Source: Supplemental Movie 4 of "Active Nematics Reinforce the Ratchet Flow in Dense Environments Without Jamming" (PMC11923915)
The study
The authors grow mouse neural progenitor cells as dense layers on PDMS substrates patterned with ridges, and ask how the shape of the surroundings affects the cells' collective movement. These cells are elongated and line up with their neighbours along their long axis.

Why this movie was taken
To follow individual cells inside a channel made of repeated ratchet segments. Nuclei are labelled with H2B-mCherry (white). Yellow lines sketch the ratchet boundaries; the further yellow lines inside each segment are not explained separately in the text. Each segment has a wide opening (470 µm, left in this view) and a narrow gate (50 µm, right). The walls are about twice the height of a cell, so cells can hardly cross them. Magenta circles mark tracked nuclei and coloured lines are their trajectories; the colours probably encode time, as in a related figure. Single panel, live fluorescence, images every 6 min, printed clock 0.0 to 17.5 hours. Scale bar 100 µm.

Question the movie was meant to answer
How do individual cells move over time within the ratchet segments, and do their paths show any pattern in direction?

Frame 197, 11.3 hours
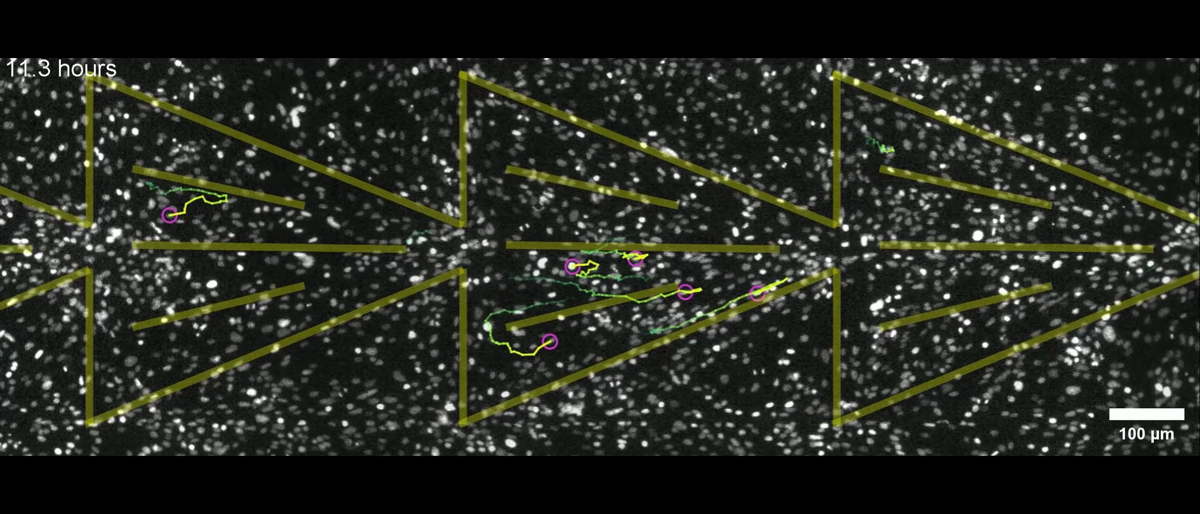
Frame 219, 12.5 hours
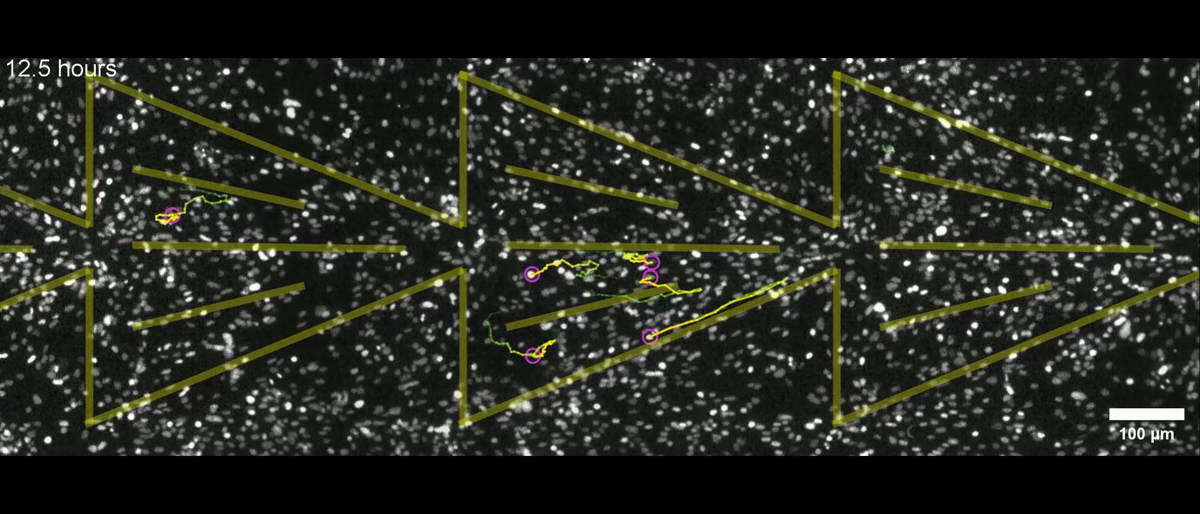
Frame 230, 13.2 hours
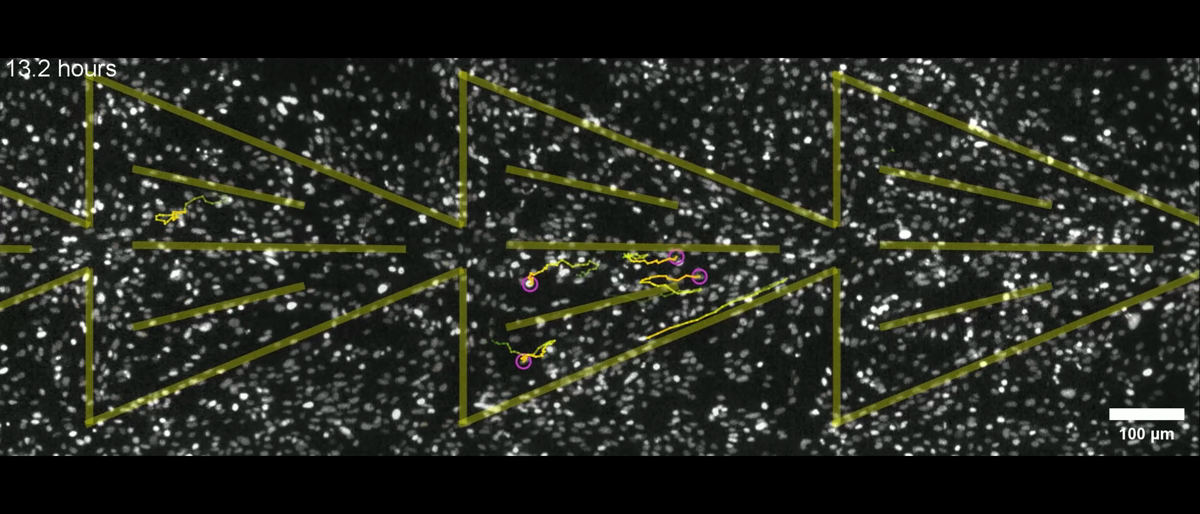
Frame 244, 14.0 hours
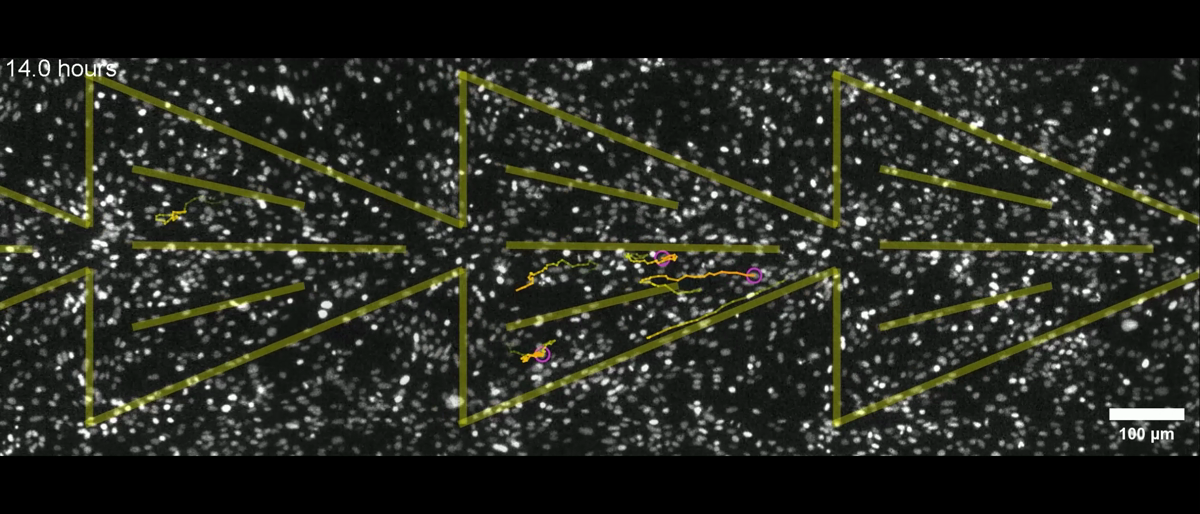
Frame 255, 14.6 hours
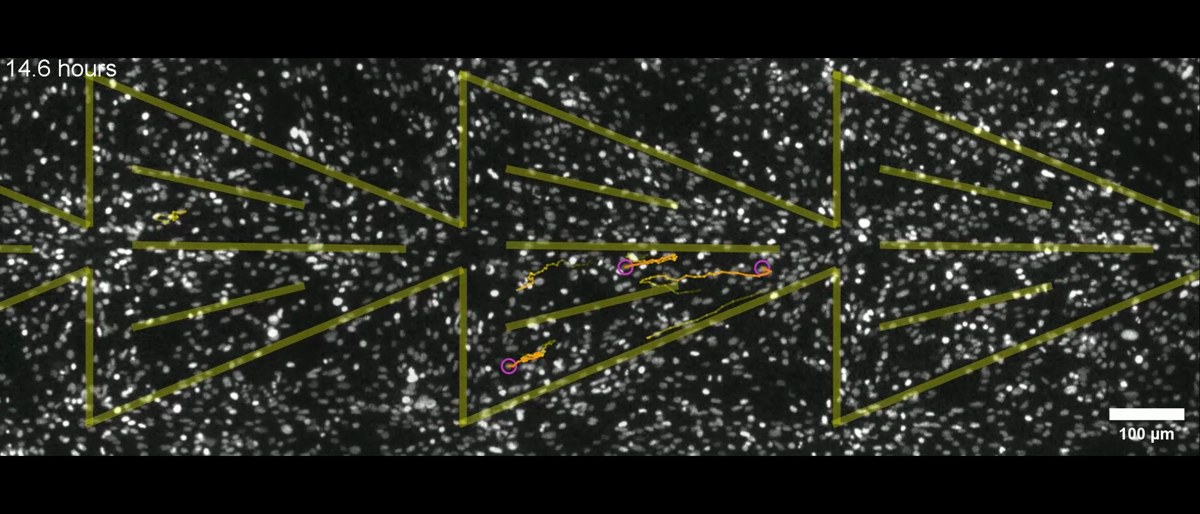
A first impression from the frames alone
An oversized bright nuclear clump travels wideward for about 6 h and seems to cross two walls on the way. Seen: a large, blurry, bright clump, much bigger than a single nucleus, can be followed from sheet to sheet. At 11.0-11.4 h it lies outside the middle segment's lower wall. Near 12.9 h it overlies that wall close to the corner. At 13.2-13.4 h it appears just inside the corner, and from about 14.0 h it is beyond the vertical wall. It then continues the same way below the first segment until about 17.1 h. My estimate is 350-400 µm in about 6 h (roughly 65 µm/h) with no obvious reversal, whereas tracked single cells usually turn within 1-2 h. Background: the walls are about twice a cell's height and are hardly crossed. Inference: this may be a cohesive cluster, or a giant or multinucleate cell, tall enough to ride over the ridges or over the layer. Its persistence would then come from size or cohesion rather than wall guidance. It moves against the population's gateward bias. Identity between sampled frames is inferred from appearance.

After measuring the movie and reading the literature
One large nuclear cluster appears to cross ridges
In a dense layer of neural progenitor cells that usually reverse direction every hour or two, one compact object carrying about ten nuclei's worth of label was seen moving one way for about 9 hours and passing over two drawn ridge lines that few tracked single nuclei cross; why it does so, and whether it crawls in or above the layer, is untested.

Not testable here: whether the object is one cell or several, whether it sits in or above the layer, and why it persists. There is no depth, membrane or bright-field image of this corner. What follows is one object in one movie.

Neural progenitors in this layer shuttle back and forth, reversing about every two hours, and ridges keep most of them in place. The first reader saw an oversized bright clump travel for six hours and cross two walls.

The clump is real. With repeated frames removed, it moves 412 µm from 11.0 to 17.1 h, 68 µm/h. Over frames 144-297 (about 9 h) a tracker unguided between anchors, with the end left free, returns the same path to about a pixel, and a blind census recovers two stretches, one over both walls. By eye it goes back to 1.3 h, 1.13 mm in 16 h, but one join failed the tracker and is by eye only.

It is soft and large: at least six nuclear areas, with label worth 8-12 nuclei in clean stretches but 22 at the wall, so it may gain or overlap neighbours. It becomes a bright bar on the slanted wall, rounds up in the corner, then passes the vertical wall. Ridges appear as dark lines where the overlay draws them. Single nuclei cross the vertical walls in 6 of 534 tracks against 52 of 614 for open lines; at slanted walls the test had no power.

The direction argument needs correcting. Outside the segment the splay is inverted, and neighbouring nuclei drift the clump's way at 18.5 µm/h, as the paper's counterflow shows. The clump outpaces them about fourfold. Its three 5 h speeds all exceed the 99th percentile of 219 single-nucleus windows, but only one exceeds the maximum, and 7% of those windows have no reversal either. Persistence is extreme, not unique.

The best reading is a cohesive multinuclear unit crawling over the ridge where two walls pinch together; an aggregate gliding above the layer is the main rival. A second cluster moves 253 µm at 77 µm/h along a wall without crossing, so crossing is 1 of 2. Most other large-object tracks in the census are slow, which speaks against a general rule.

The text passages, Figure 1 and supplement text do not mention it. The nearest paper opened, PMC12077783, has persistent progenitor clusters in a growth-factor gradient; a dense ridged nematic layer is what remains new.

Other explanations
1. Aggregate gliding on top of the layer: about 25%. For: blurry outline, walls pose little obstacle. Against: it deforms at the walls. Annulus count 13.5 v 13.3 elsewhere does not discriminate.
2. Carriage by local flow along the outer ridge as sole cause: about 7%. Right sign, but about a quarter of the speed, and no account of the crossings. Ridge guidance may still contribute to straightness; this was not tested separately.
3. Wall overlay misplaced or a gap in the ridge near the corner: about 8%. Ridges appear as dark lines at the drawn places and vertical walls block most single nuclei, but both crossings lie close to a corner and no bright-field image of it exists.
4. Different clumps at successive times: about 3% within frames 144-297; about 15% across 94-144.
5. A bright wave of crowded nuclei rather than an object: about 2%; the object keeps its outline between successive frames.

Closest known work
Nearest opened: PMC12077783 (passages): retinal progenitor cells wander singly but clusters move persistently in an FGF gradient; a model explains it by uneven cohesion. Same: progenitors, persistence with clustering. Left as new: one such object inside a dense nematic layer, without a described gradient, passing over two ridges.
PMC10531202 (abstract only): tetraploid tumour cells are more motile than diploid. Differs: tumour lines, one doubling, no crowd or walls.
PMC11923915 (source, opened): single-cell reversal and counterflow, no clump.
PMC3176770 (abstract only): Schwann cells follow PDMS grooves; bears on ridge guidance of single cells.
Six searches returned no multinuclear object crossing ridges in a nematic cell layer; that is a limited search.

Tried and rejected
Template tracking drifted off the clump from all 3 starts. The shortest-path tracker replaced it but failed on 94-144 and on the whole-movie run. A nucleus-free halo that seemed visible near frames 154-168 vanished on counting. The single-nucleus crossing test at slanted walls lacked a working control. The first all-movie census returned nothing and was redone; most of its tracks are slow. The Movie 2 census was swamped. Fast objects near the tracked-cell overlays in a check were not checked and not used.

